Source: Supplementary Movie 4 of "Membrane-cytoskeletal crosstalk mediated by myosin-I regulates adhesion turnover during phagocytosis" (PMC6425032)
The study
The authors compare primary mouse bone marrow-derived macrophages from wild-type mice and from mice lacking two class 1 myosins, myosin 1e and myosin 1f, to test what these motors do when cells take up antibody-coated targets.

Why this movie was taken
It illustrates the assay used to follow membrane dynamics. One live wild-type macrophage, serum-starved and exposed to FM 1-43, is added to a flat glass surface coated with IgG, which it cannot engulf ("frustrated phagocytosis"). FM 1-43 is a lipid dye, also present in the bath, that fluoresces much more strongly in membrane than in solution; whole-cell intensity is used as a readout of membrane area. Top panel: transmitted light (bright field in the caption, DIC in the methods). Bottom panel: FM 1-43, widefield fluorescence, greyscale. One frame every 15 s; printed clock in minutes:seconds, 00:00 to 05:15. Scale bar 10 µm.

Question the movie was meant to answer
How do the cell's shape and its membrane dye signal behave over time after it meets the IgG-coated surface?

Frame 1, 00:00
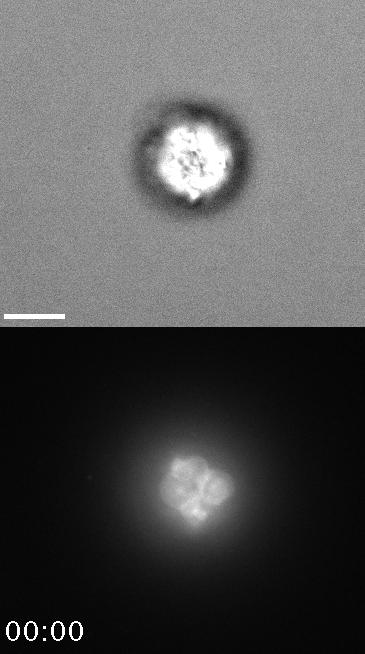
The macrophage, suspended until now, is just meeting glass coated with IgG. In phagocytosis generally, Fcγ receptors bind clustered IgG and signal through Src-family kinases, Syk and PI3-kinase, so that Arp2/3-driven actin assembly pushes membrane around the target. Class 1 myosins such as 1e and 1f are motors that tie actin to the membrane. Because flat glass can never be enclosed, the cell spreads over it as if building a phagocytic cup that cannot close. Spreading needs surface. In other work it comes from plasma membrane wrinkles (shown in neutrophils, PMC5575107) and from internal vesicles delivered by exocytosis (PMC12273632). FM 1-43 helps separate these: unfolding already stained membrane should add little whole-cell signal, while newly exposed membrane should take up dye from the bath and raise it.

At present the cell is still rounded and has no lamella: its body is compact, about 12-13 µm across, with the strong transmitted-light halo of a tall cell. Several stained lobes a few micrometres wide have sharp edges while the body above them is blurred, so they are probably the cell's first separate footholds on the glass, though blebs or large folds could look similar. The haze around them is out-of-focus light from the tall body, not spread membrane. One frame cannot show whether receptor signalling has begun.

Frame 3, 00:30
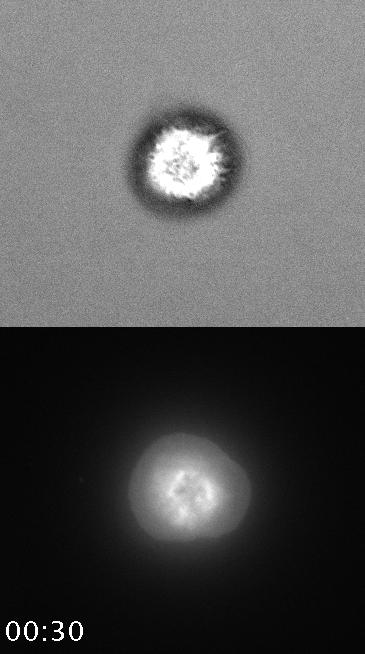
The macrophage has engaged the IgG and is spreading quickly, sending a thin lamella outward on nearly all sides, like a phagocytic cup opened flat. Its FM 1-43-stained footprint widens from about 12 to 16 to 20 µm, so the edge advances about 2 µm every 15 s and the area nearly triples. This speed and rounded front fit Fcγ receptors engaging fresh IgG while branched actin pushes the membrane, though neither is labelled.

The first footholds broaden and by 00:15 meet along a bright seam, probably overlapping edges; by 00:30 they form one sheet with only shallow notches.

The cell body stays tall and compact, with small projections on one side. The dim, even lamella and brighter, textured centre suggest that folded membrane still lies over the body and could be feeding the spread. FM 1-43 signal collected over the whole field rises only about 10%, and part of that is probably haze from the tall body coming into the field as the cell lowers. Most of the new sheet therefore probably uses membrane that was already stained, although some exocytosis cannot be excluded.

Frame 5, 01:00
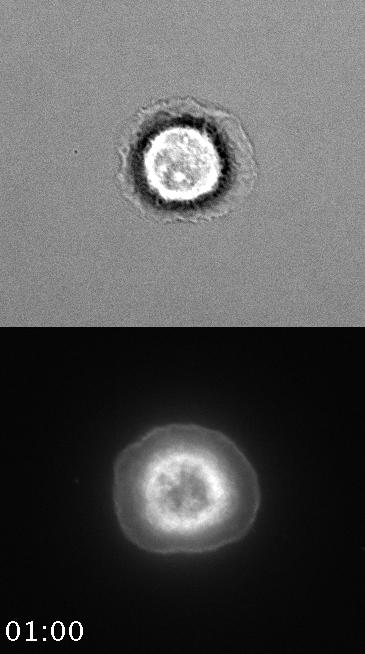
The macrophage keeps spreading over the IgG, but its front now advances at about half its earlier rate. The FM 1-43-stained footprint widens from about 20 to 22 to 24 µm, or roughly 1 µm per edge every 15 s, and still grows on all sides, so its last notches largely smooth out. The slowing probably reflects rising membrane tension or a growing perimeter for actin to push, rather than a lack of IgG ahead.

The lamella margin becomes wavy in transmitted light and gains a thin, brighter FM 1-43 rim, probably where membrane ruffles or folds back on itself. Sharper focus on the glass must account for part of this.

The central stain resolves into a ring around a dimmer core, so the membrane reserve may lie mainly around the flanks of the still-tall body, although side membrane seen edge-on or stained vesicles could look similar. Fine radial projections now show all around the body's dark border, so surface folds are still present there. Whole-field FM 1-43 signal rises by about a tenth while the footprint grows by half, again more consistent with unfolding stained membrane than with adding an equal area of new membrane.

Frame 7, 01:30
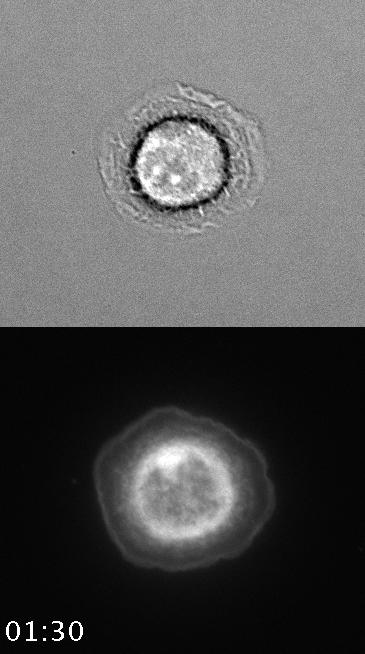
The macrophage keeps opening its flattened cup and has stopped slowing: the FM 1-43 footprint widens from about 24 to 28 to 30 µm, roughly 1.5 µm per edge every 15 s, and its area grows by about half. That weakens my suggestion that tension or a longer perimeter was braking the front, and implies membrane is still available.

Some supply probably comes from the body, which is flattening: its base broadens while the transmitted-light halo weakens. The FM 1-43 ring widens with it and gains a brighter patch on one side, perhaps bunched folds or stained vesicles.

The lamella now carries wavy ridges roughly parallel to its edge, likely dorsal ruffles or folds built by actin, and its outline becomes scalloped, so protrusion is locally uneven. Short radial projections persist around the body's base. Whole-field FM 1-43 signal rises only about 5%, so any net addition of unstained membrane is small beside the growth of the sheet; fusion of vesicles that were already stained would not show this way.

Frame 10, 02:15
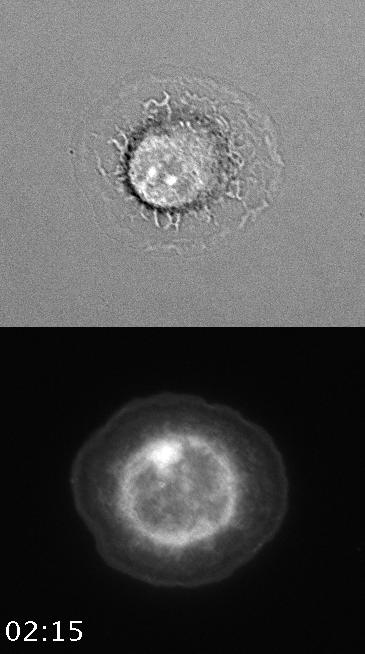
The macrophage is still opening its flattened cup, now more slowly, while its body sinks into the sheet. The FM 1-43 footprint widens from about 30 to 36 µm, roughly 1 µm per edge every 15 s, and gains about 40% in area. Its scalloped outline rounds up as lagging stretches catch up, so receptor-driven protrusion probably still works around the whole perimeter.

The body's dark transmitted-light border fades first on one side, suggesting uneven flattening. Wavy, branched ridges become prominent around its base while much of the outer lamella is smoother. They are probably folds of surplus membrane, so surface reserves are apparently not yet exhausted, although actin-driven ruffles could look similar.

The FM 1-43 patch persists and stands out more, largely because the ring around it dims by about 15% while the patch itself stays about as bright. A patch that holds its signal while surface membrane is drawn away favours stained endosomes clustered beside the nucleus over bunched surface folds, and the dim core may partly be nucleus. Whole-field signal rises only about 4%, so the sheet is growing mostly by redistributing stained membrane; this does not rule out balanced exocytosis and uptake.

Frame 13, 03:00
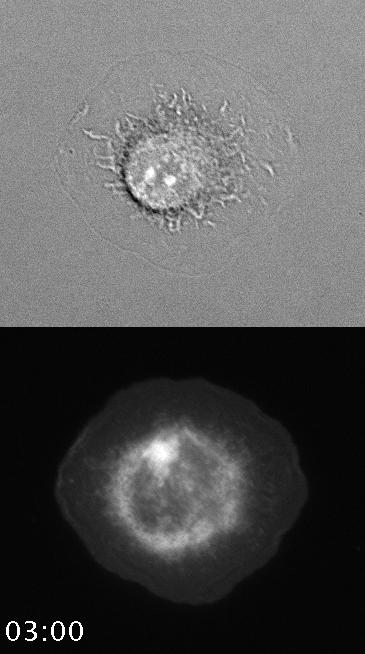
The macrophage keeps opening its flattened cup: the FM 1-43 footprint widens from about 36 to 42 µm, nearly 1 µm per edge every 15 s and less at the end, adding a little over a quarter in area.

Its membrane is being redistributed rather than added. Whole-field FM 1-43 signal is now essentially flat, while signal over the body falls by about a tenth and signal in the surrounding sheet rises by about a third. This fits stained body folds paying out into the lamella, though balanced exocytosis and uptake could hide within a flat total.

The wavy ridges of the outer lamella largely disappear, leaving a thin, evenly stained sheet, while those around the body become mostly short and radial and the FM 1-43 ring gains a frayed outer fringe. Probably the advancing sheet has used up its own slack and now pulls remaining folds outward from the body, although radially organised actin could shape them too. The reserve I described therefore seems increasingly confined to the body's flanks.

The body flattens further, keeping a dark transmitted-light border mainly on one side. Its smooth, round region, probably the nucleus, overlies the dimmest FM 1-43 zone, and the bright patch stays beside it, supporting juxtanuclear endosomes.

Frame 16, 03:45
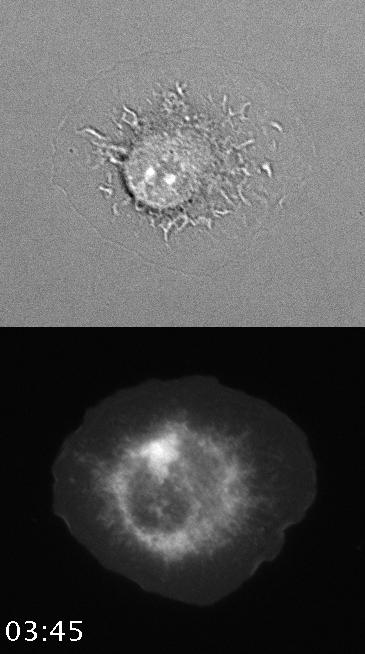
The macrophage has nearly finished opening its flattened cup. Its FM 1-43 footprint widens only from about 42 to 44 µm, adding roughly 7% in area, mostly along one axis and before 03:30; it then nearly holds steady.

Protrusion is no longer coordinated around the perimeter: one flank stalls, perhaps retracting by a few tenths of a micrometre, and develops a notch with a brighter stained rim, where the edge probably folds or thickens. In other work, rising membrane tension and myosin II contraction oppose late spreading; either could act here, as could weakening receptor signalling.

Folds still stand around the body, becoming longer and partly looped and reaching farther into the lamella, while the FM 1-43 ring frays into radial strands. Membrane reserve is therefore not visibly exhausted when spreading stalls, though actin may hold these folds in place and make them unavailable.

The dim FM 1-43 zone sharpens into a disc matching the smooth round region in transmitted light, strengthening its identification as the nucleus. The bright patch beside it persists, so stained endosomes show no obvious depletion.

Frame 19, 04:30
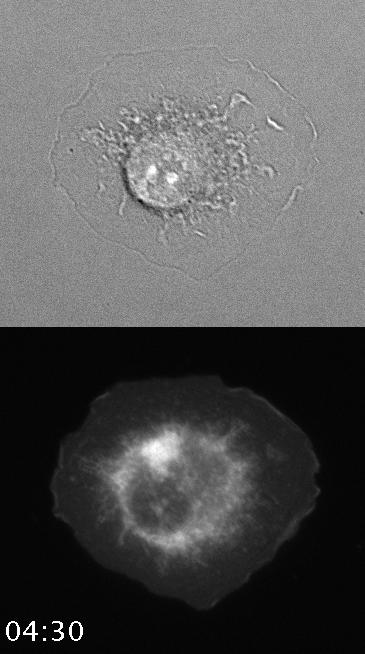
The macrophage has stopped opening its flattened cup and is now remodelling the edge. Its FM 1-43 footprint stays near 44 µm, gaining at most a few percent in area. The notched flank largely fills in by 04:00, so what I read as possible retraction was a temporary lag; protrusion can still act locally.

From 04:15 the margin becomes thicker and more angular, with ridges in transmitted light and a brighter FM 1-43 rim along several stretches. The edge is probably ruffling or folding back because actin still pushes while the front cannot advance, or because myosin II contraction opposes it. Sharper focus may exaggerate this.

Folds around the body shrink and become more granular, especially beside the nucleus, while a few remain isolated in the lamella. Since the footprint barely grows, these folds are probably collapsing or being redistributed, perhaps partly into the rim, rather than feeding spread. The juxtanuclear FM 1-43 patch persists, again without obvious depletion.

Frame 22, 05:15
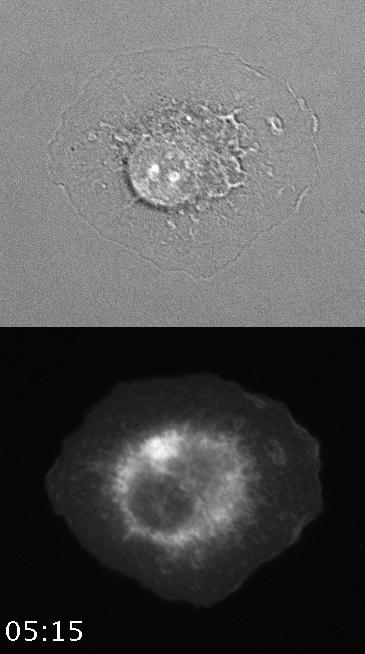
The macrophage holds its flattened cup near its maximum, about 45 µm across and about 2% larger, while its surface keeps reorganising. One pointed flank creeps outward by less than 1 µm as its bright FM 1-43 rim fades, so that rim was probably a fold partly paid out into local protrusion. The opposite flank also advances by nearly 1 µm. There, by 05:00, a ridge first seen at the margin lies just inside a new stained rim. The ridge itself moves inward at most about half a micrometre, so it was mostly left behind by the advancing edge, with at most a small contribution from rearward actin flow.

The body's outlying folds thin out and the FM 1-43 ring's fringe shortens, while thicker, branched ridges gather against one side. This favours inward collapse or gathering of folds over transfer to the rim. An isolated bar-like fold opens into a small stained loop, perhaps a circular ruffle or macropinocytic cup, though closure is not seen.

The juxtanuclear patch persists with a nearly constant signal, so no large loss of stained endosomes is evident. Whole-field FM 1-43 signal is flat, giving no sign of a late burst of membrane addition. Stalled spreading with folds remaining suggests that membrane supply alone is not limiting.

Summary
A macrophage meeting immobilised IgG spreads as though building a phagocytic cup. From other work, Fcγ receptors trigger branched actin that pushes membrane outward, with surface drawn from folds and vesicles; receptors, actin and myosins are not labelled here. The cell began round, with a body about 12-13 µm across resting on a few lobed footholds (00:00). It sent a lamella out on all sides, reaching about 24 µm by 01:00, 36 µm by 02:15 and 42 µm by 03:00. From 00:15 to 02:45 the footprint gained a fairly steady 70-110 µm² every 15 s. Growth nearly stopped by 03:30, at about 44 µm, and the final footprint was about 45 by 39 µm. Meanwhile the tall body flattened, exposing a nucleus outlined by excluded FM 1-43. Ridges, probably membrane folds, appeared first in the lamella and then mostly around the body, reaching farthest at about 03:30-03:45. A compact stained patch, probably endosomes, emerged beside the nucleus from about 01:30 and persisted. After 04:00 the edge thickened and ruffled, while many folds around the body thinned and others gathered on one side. Folds therefore remained when spreading stalled.

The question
The movie answers both parts for this cell, the second with limits. Shape: fast, nearly isotropic spreading with body flattening (00:00 to 03:00), then a plateau with edge remodelling (03:30 to 05:15). Dye distribution: a lobed mass becomes a bright central ring with a dim lamella (01:00), then a frayed ring with a dark nucleus and a bright juxtanuclear patch (03:45, 05:15). Dye amount: background-corrected signal over the field rises by about 20% by 01:00 and 33% by 02:15, then by only about 2% more while the footprint still grows by over 40%. The signal thus levels off about a minute before the area does. The early rise is an upper limit: haze from the tall body spills outside the field at first, and allowing for it leaves a total rise of roughly 10-20%. After 02:15 that haze is negligible and dye shifts from body (down about 17%) to surrounding sheet (up nearly 60%). Display scaling and bleaching are unknown. One wild-type cell says nothing about what myosins 1e and 1f do.

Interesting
1. The footprint grows about twelvefold but the dye signal by a third at most. A smooth 12-13 µm sphere has about 450-530 µm² of surface, whereas a thin sheet this size needs about 2,550 µm² on its two faces. Most of the sheet was therefore probably already stained, as folds or as preloaded vesicles. Wrinkles hold about 150% extra membrane in resting neutrophils (PMC5575107), which would not by itself cover a fivefold need. I am fairly sure of the mismatch and unsure of the source. Electron microscopy of unspread cells, membrane capacitance and blocking exocytosis could separate these.

2. Folds persist, then collapse or gather, around the stall. Membrane supply may not be limiting if actin or membrane–cortex linkers hold the folds in place. Their persistence is clear; the cause is a guess. Tether-based tension measurements, with acute actin or myosin II inhibition, would test it.

3. The juxtanuclear FM 1-43 patch keeps a nearly constant signal through the later spreading while the ring around it dims by about a third. It may be a recycling compartment that is not strongly drained, or one replenished by uptake. I am moderately confident it is endosomal. Rab11 or transferrin co-imaging, and dye washout before contact, would test identity and turnover.

